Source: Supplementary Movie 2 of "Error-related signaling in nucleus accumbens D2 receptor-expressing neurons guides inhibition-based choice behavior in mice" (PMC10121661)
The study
The authors image and optogenetically silence D1 or D2 receptor-expressing neurons of the nucleus accumbens in male mice doing a touchscreen task. Two pictures appear; the mouse must avoid a constant one (flag) and touch the other, which changes every trial, to get milk. Touching the flag gives no milk and a 5-s time-out with the house light on.

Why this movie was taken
It is an example recording of one error trial (flag touched) from a freely moving D2-Cre mouse. Top left: miniature microscope view through a GRIN lens in the dorsolateral accumbens; D2 neurons express the calcium sensor jGCaMP7f (brighter when calcium rises). Top right: calcium traces in red, yellow and cyan, apparently of the cells outlined in the same colours; the vertical line seems to mark the current time. Bottom: camera view of the chamber, touchscreen windows on the right. The printed clock runs from 15:23:32 to 15:24:03, about 31 s. Imaging was acquired at 20 Hz and downsampled twofold in time. No scale bar.

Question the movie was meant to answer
How does the activity of individual D2 neurons relate to what the mouse does during an error trial?

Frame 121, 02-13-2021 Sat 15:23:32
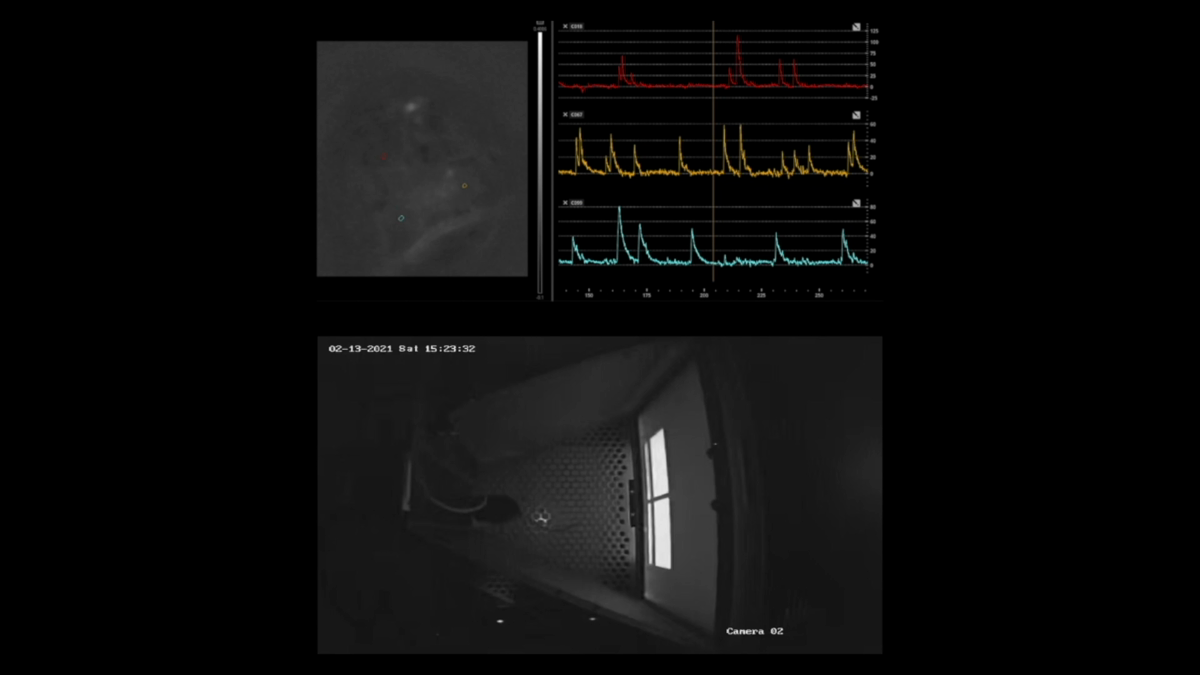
The system is a set of D2 receptor-expressing neurons in the dorsolateral accumbens of a mouse about to decide which picture to touch. Most are probably medium spiny neurons, which other work shows rest hyperpolarized, near -66 mV in D2 cells of the accumbens core (PMC6026590), and which probably stay nearly silent until converging glutamate inputs from cortex, amygdala, hippocampus and thalamus drive them; they then inhibit targets such as the ventral pallidum. Dopamine restrains them through Gi-coupled D2 receptors, so the 0.5-2 s dopamine dip known to follow an unexpected missing reward (PMC8483376) could release them. This trial, in which the mouse touches the flag and gets no milk, tests whether individual cells become active around approach, choice or that negative outcome. Because jGCaMP7f reports calcium, each sharp rise with a slower decay probably marks a burst of spikes, not a single one.

At this moment all three outlined cells are quiet: their traces lie at baseline at the time marker, roughly 20 s after the last transient in the cyan-traced cell and longer in the other two. Their earlier transients are sparse and only partly coincide, so they do not fire as one unit. A brighter, unoutlined spot is probably another active cell, and a weaker one lies near the yellow-outlined cell. The mouse is in the dark at the end of the chamber away from the screen, so it is probably waiting for the trial to start. The screen windows are overexposed, so they cannot show whether pictures are present.

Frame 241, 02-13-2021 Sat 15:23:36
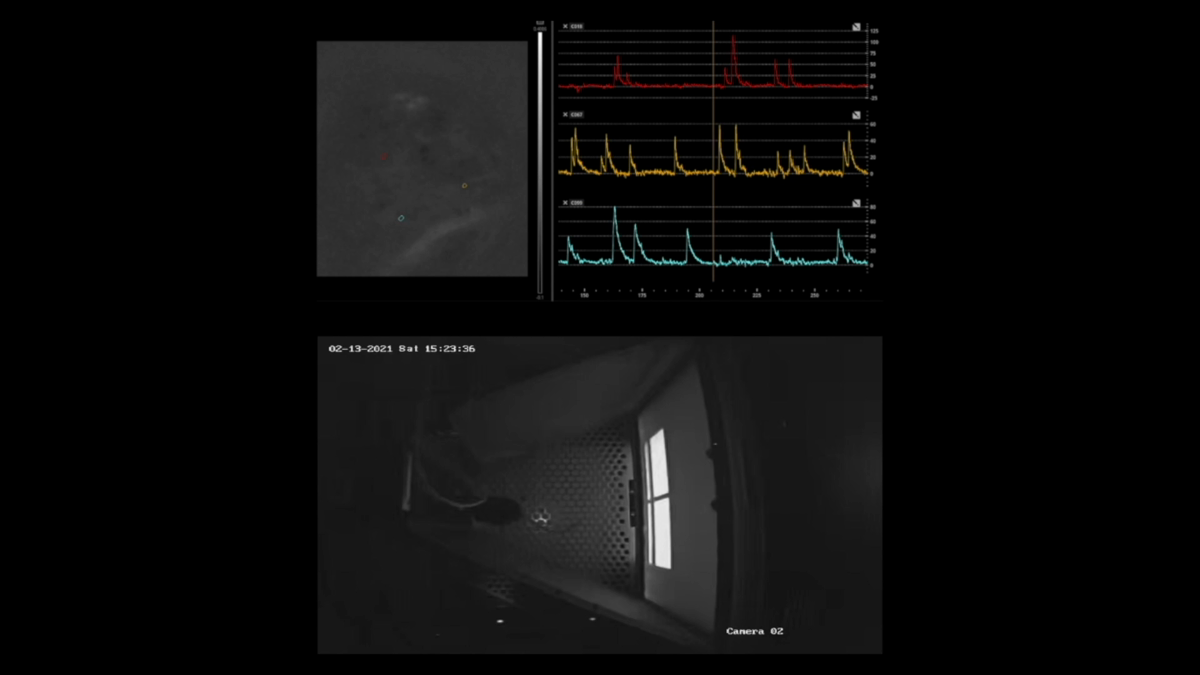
The D2 neurons keep a low level of activity going in single cells while the mouse waits, and none of it involves the three outlined cells. Their traces stay at baseline as the time marker crosses this interval, and the mouse remains near the far end of the chamber in the dark.

The bright unoutlined spot fades over about three seconds and the weaker spot near the yellow-outlined cell fades too, as expected when bursts end: pumps and exchangers clear their calcium and jGCaMP7f releases what it had bound, so fluorescence outlasts spiking. Meanwhile a cell directly beside the fading spot lights up at about 15:23:35, and a third dim one joins them by 15:23:36. A patch that rises while its neighbour falls cannot be leftover calcium, so new bursts are still starting, one or two cells at a time. These are probably other D2 neurons, although out-of-focus neurites could contribute.

With no cue and hardly any movement, this sparse turnover is the background against which later responses must be judged.

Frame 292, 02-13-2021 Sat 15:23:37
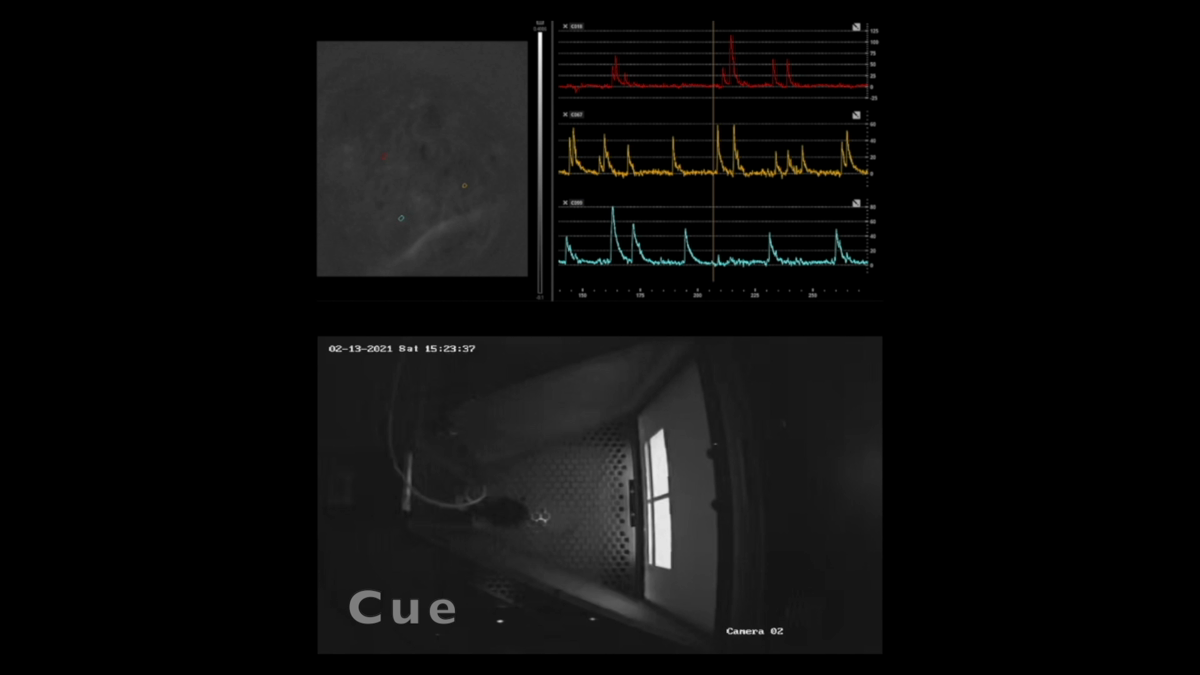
The three outlined D2 neurons are still silent as the trial reaches its labelled cue, but another neuron fires before it. A patch beyond the red-outlined neuron, near the edge of the field, lights up just after 15:23:36 and decays over the next second. A faint diffuse glow spreads across the field at the same time and is gone before the label. The glow probably comes from out-of-focus neurites or a small brain movement, since it has no cell-like outline. This activity comes about a second and a half before the cue label, so the cue cannot have caused it. The earlier group of spots fades almost into the background, as expected if those neurons have stopped bursting and are clearing calcium.

The traces of the outlined cells remain at baseline at the time marker, and the yellow-traced cell's next transient lies just ahead, not yet reached. Lack of transients suggests that excitatory input is not driving bursts in these cells, though isolated spikes could go undetected.

The mouse has barely shifted, and its cable emerges from the end away from the screen, so its head is probably still near the rear wall, where the cable area brightens as the label appears, perhaps from a cue light. This is the moment to judge cue responses from, and none is visible yet.

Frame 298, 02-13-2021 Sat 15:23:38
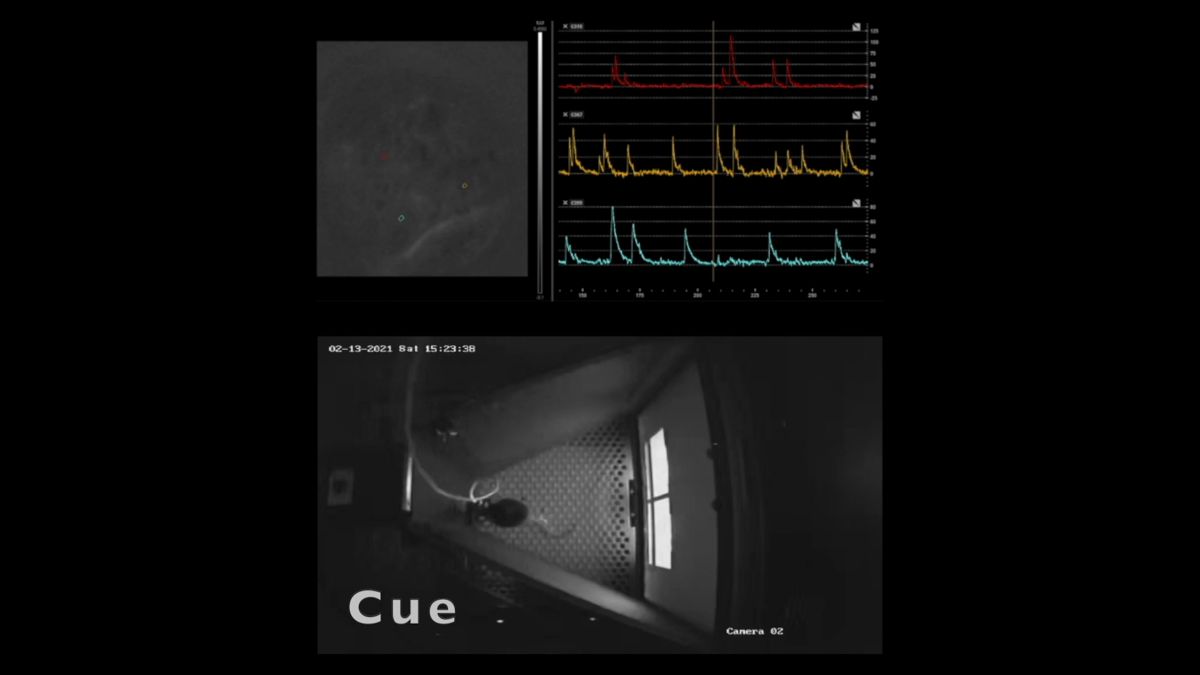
The D2 neurons have not yet answered the cue with a visible burst, although the animal's surroundings have clearly changed. The rear of the chamber and the floor brighten within about a second while the screen windows look the same, which supports a light at the rear as the labelled cue, although camera exposure may add to the brightening. The mouse stays put with its implant toward the rear wall and its tail toward the screen, so it is not yet approaching a picture.

All three traces remain at baseline at the time marker, which still sits just before the yellow-traced cell's rise, and no new cell lights up in the field. jGCaMP7f usually reports a burst within a few hundred milliseconds, so a strong, immediate response to light onset is unlikely in these cells. The yellow-traced cell's coming transient may instead accompany a later cue response or the mouse's first movement, which the next moments should help separate.

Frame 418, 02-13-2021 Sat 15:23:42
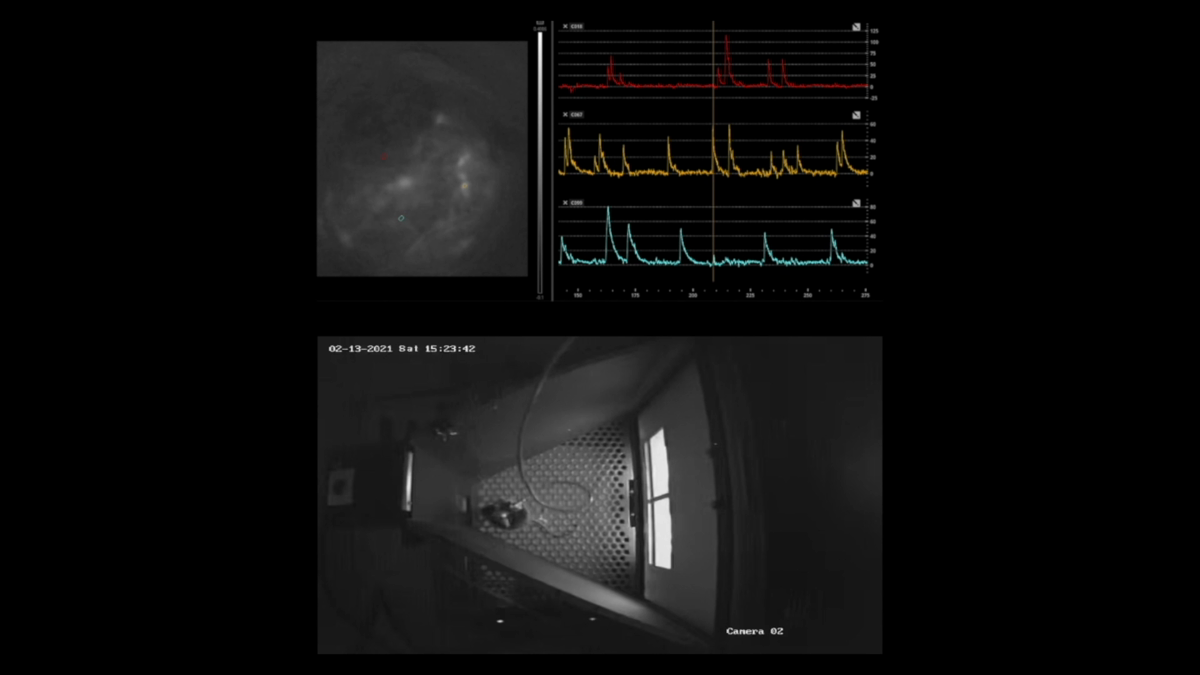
The D2 population switches from near silence to activity, and different neurons join at different times. Within about a second of the cue label, two or three unoutlined patches light up while the mouse still faces the rear wall, and others join singly until about 15:23:40. They partly fade, then the yellow-outlined neuron brightens just after 15:23:41, and within half a second many patches glow around it and across the central field.

As this happens the mouse draws its head back from the rear wall: its implant tilts over its body and the cable loops toward the screen, while the trunk stays where it was. The yellow-outlined neuron begins to brighten about 0.2 s before the head visibly moves, so its burst is not a consequence of the completed movement. The same neuron also burst with the head tilted back like this, 2-3 s after the cue, in the correct trial recorded earlier in this session.

The early patches fit a cue response, whereas the later, larger wave fits preparing or starting this head movement. Converging glutamate input probably drives these bursts; brain movement or out-of-focus neurites may add to the diffuse glow. The yellow trace is at its transient, the red is flat and the cyan shows only a tiny bump, so recruitment is selective. The earlier lack of a cue response holds for the outlined cells, not for the wider population.

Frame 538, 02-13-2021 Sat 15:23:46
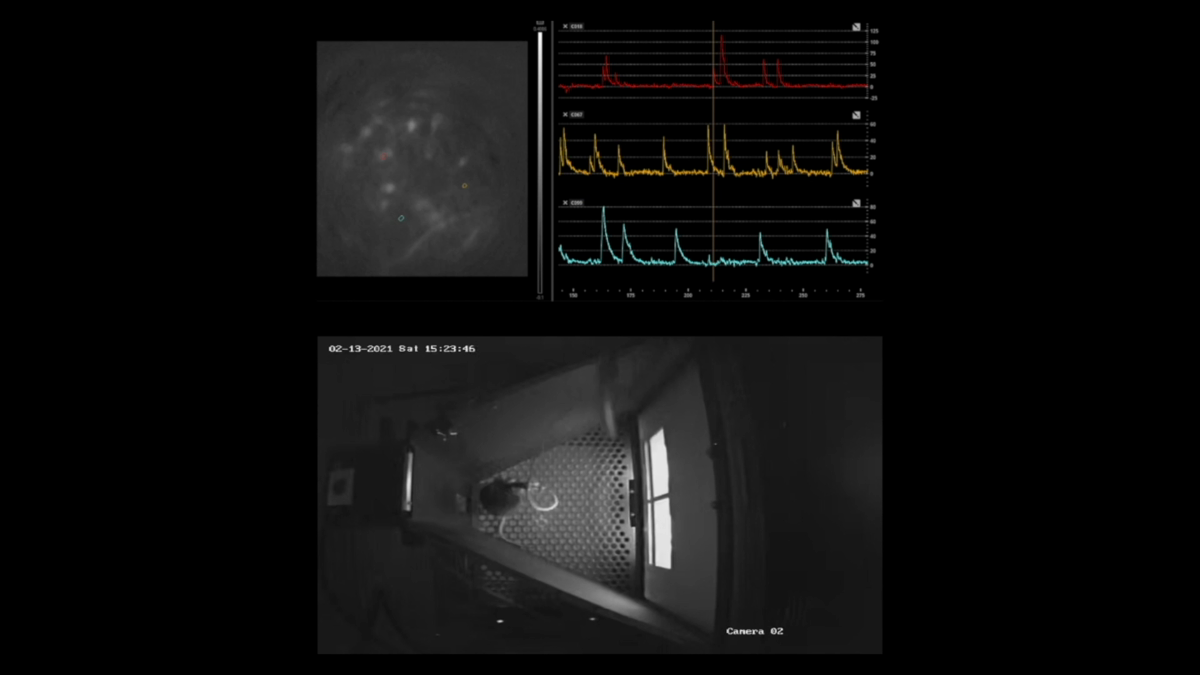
The D2 neurons pass activity from one subset to another as the mouse turns to face the screen. The earlier wave peaks at about 15:23:42.5, including a broad glow, while the head is still drawn back; by the end of that second the implant points at the rear wall again. The wave then decays over about two seconds to a few compact cells, and the yellow-outlined neuron returns toward baseline, consistent with a brief burst followed by calcium clearance.

The mouse swings round only at the end of 15:23:43 and faces the screen by 15:23:44, more than a second after the wave peaked. The wave therefore fits the head movement at the rear wall better than the turn. New cells then join one after another: two at about 15:23:44.4, just after the turn, two more around 15:23:45, and from 15:23:45.5 a group around the red-outlined neuron, which brightens as its trace begins a small rise. The cyan-traced cell stays flat.

These cells appear while the mouse stays nearly in place facing the pictures, so locomotion alone is unlikely to explain them. Changing glutamate input, perhaps from viewing the pictures or preparing to approach, probably recruits them; local inhibition between spiny neurons might sharpen the handover.

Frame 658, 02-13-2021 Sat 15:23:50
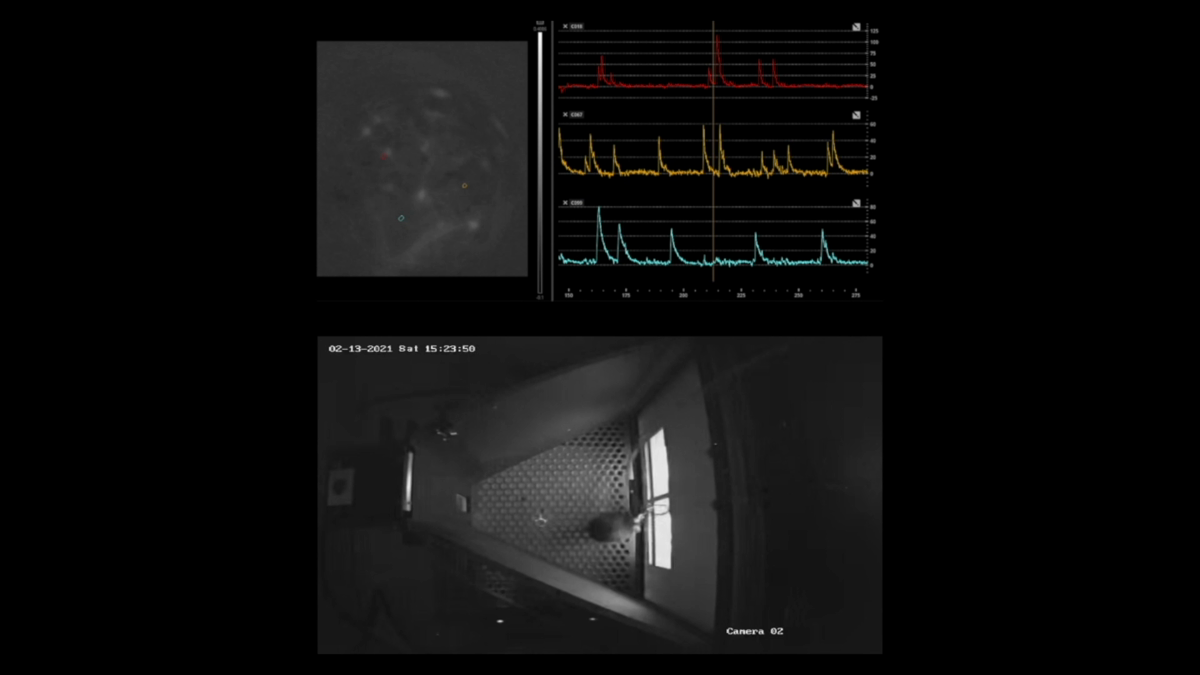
The D2 neurons fire most just before the mouse sets off, then quieten as it crosses the chamber. The red-outlined neuron makes its small rise at about 15:23:46 and its neighbours peak up to a second later, while the mouse is only extending toward the screen. The run starts by 15:23:47, and by 15:23:48 these cells have lost roughly half of their signal. Their drive therefore probably relates to preparing or starting the approach rather than sustaining locomotion. Because jGCaMP7f signal outlasts spiking, the bursts probably ended around the start of the run.

In the correct trial recorded earlier in this session, one of these neighbours also lit up just before the run, but the red-outlined neuron did not. Approach alone is therefore not enough to drive it.

The mouse pauses near the midline between the windows at about 15:23:48, swings its head at 15:23:49 and is at one window by 15:23:50, which may be a first inspection rather than a choice. A few other neurons now brighten, including one that appears at 15:23:49 far from the red-outlined cell. These could carry choice or turning signals. All three outlined cells are near baseline, with large red and yellow transients just ahead; no touch or time-out is evident yet.

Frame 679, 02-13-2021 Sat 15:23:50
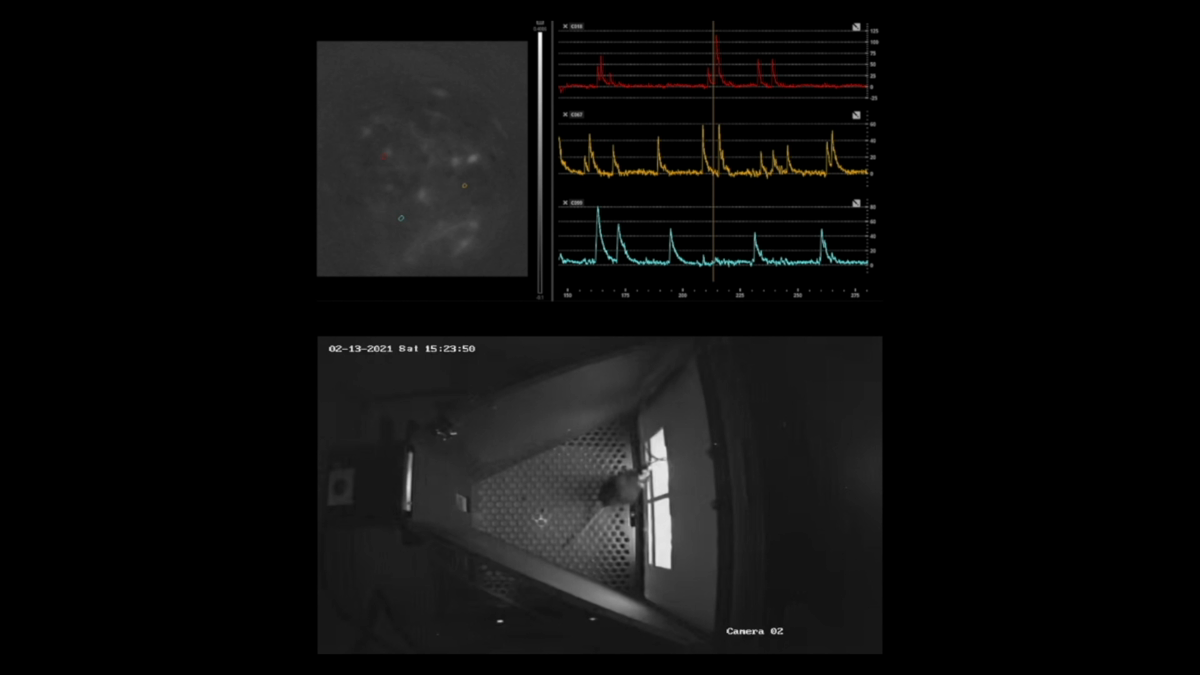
The mouse changes sides before a choice registers, and a new D2 subset joins as it does so. It leaves the window it had reached, swings its head and body across the midline within about half a second, and ends with its implant at the other window. Of two compact patches near the yellow-outlined neuron, the dimmer begins to rise just before the swing and levels off quickly, whereas the brighter one appears once the swing is under way and is still rising at its end. Another neuron lights up beside a fading one farther off. Other patches keep their positions as these appear, so whole-field movement cannot easily explain them.

Given jGCaMP7f's short lag, the dimmer cell probably burst before the swing and the brighter one during it. Input about turning, abandoning one option or committing to the other could drive them. In the correct trial recorded earlier in this session the mouse also moved from one window to the other before touching, yet the brighter cell stayed dark, so the swing alone is not enough to recruit it.

The outlined cells remain near baseline, with the red-traced cell's large rise imminent. No time-out is evident, so the first window was probably only sampled.

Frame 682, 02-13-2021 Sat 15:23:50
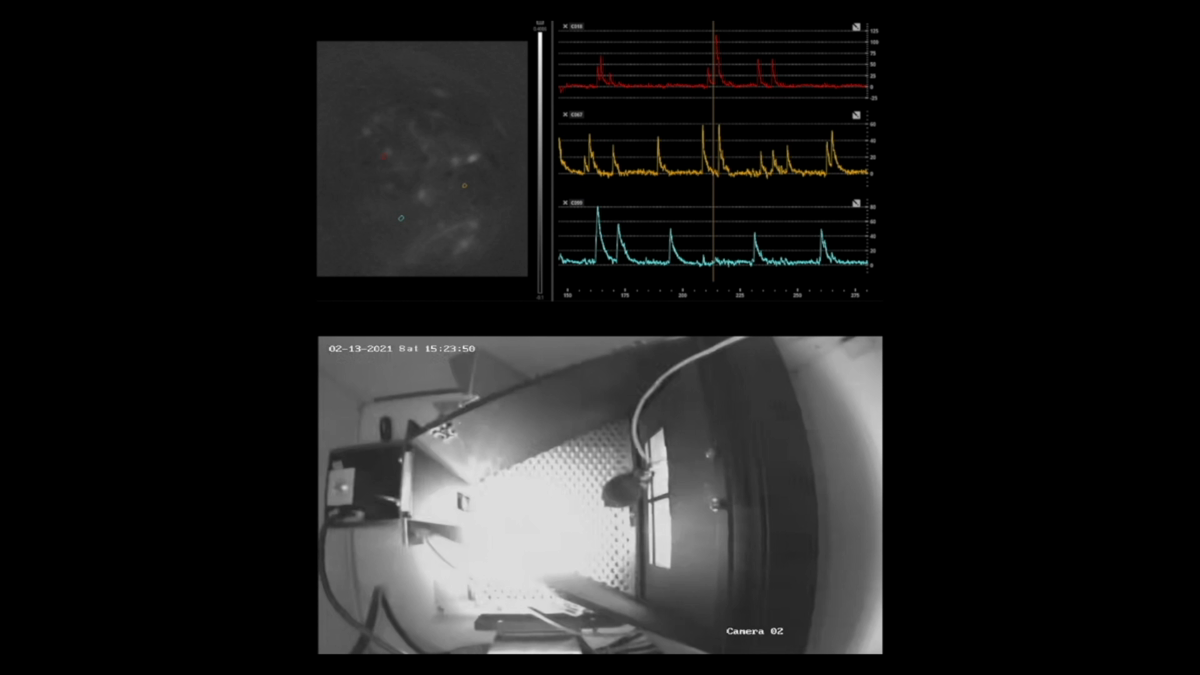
The choice has now become an error: the house light floods the chamber while the mouse is still at the second window, so its touch on the flag has almost certainly just registered and the time-out begun. The mouse's posture barely changes, so it has not yet visibly reacted.

The D2 neurons have not reacted either. The same compact patches near the yellow-outlined cell, and the dimmer ones elsewhere, stay lit at similar brightness, and all three outlined cells remain near baseline. Because this pattern was present before the light, it cannot be a response to the error signal; it fits the final side switch or commitment to touch better, without showing that it encodes a wrong choice.

An unchanged field so soon is expected, since visual input, any dopamine dip that relieves D2 inhibition, and calcium binding to jGCaMP7f all take time. The large red and yellow transients just ahead therefore fall after feedback onset, making them candidates for outcome responses, though light itself or withdrawal from the screen could also drive them.

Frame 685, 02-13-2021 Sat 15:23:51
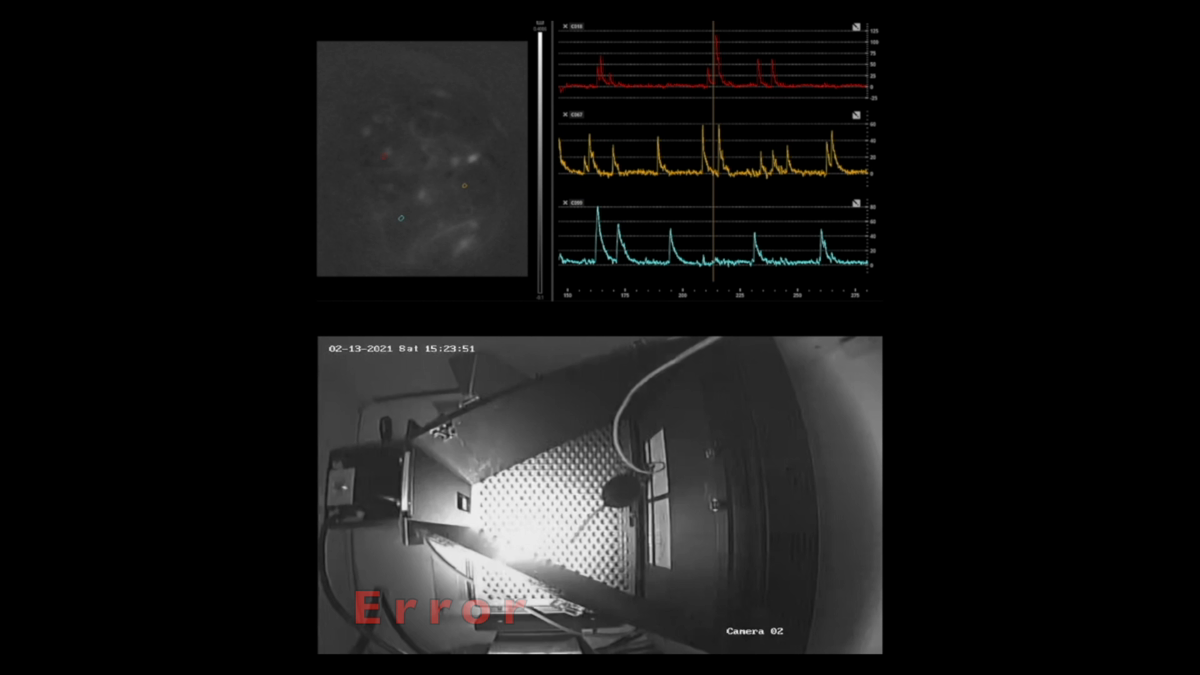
The mouse is now confirmed to have made an error, but its D2 neurons still carry the activity they had before feedback. The error label appears while the animal remains at the second window, supporting the earlier inference that it touched the flag. Its body has barely shifted and it is not yet withdrawing. The chamber looks darker than a moment ago, most likely because the camera is adapting to the house light, so the time-out light has probably not ended.

The patches near the yellow-outlined neuron stay lit at much the same brightness, no new cell joins, and the three traces remain near baseline. Only a fraction of a second has passed, so this is too early to rule out a response to the light or to the missing milk. The lingering signal probably reflects calcium from bursts around the side switch or touch, perhaps with some continued firing. The red-traced cell's large rise is still just ahead.

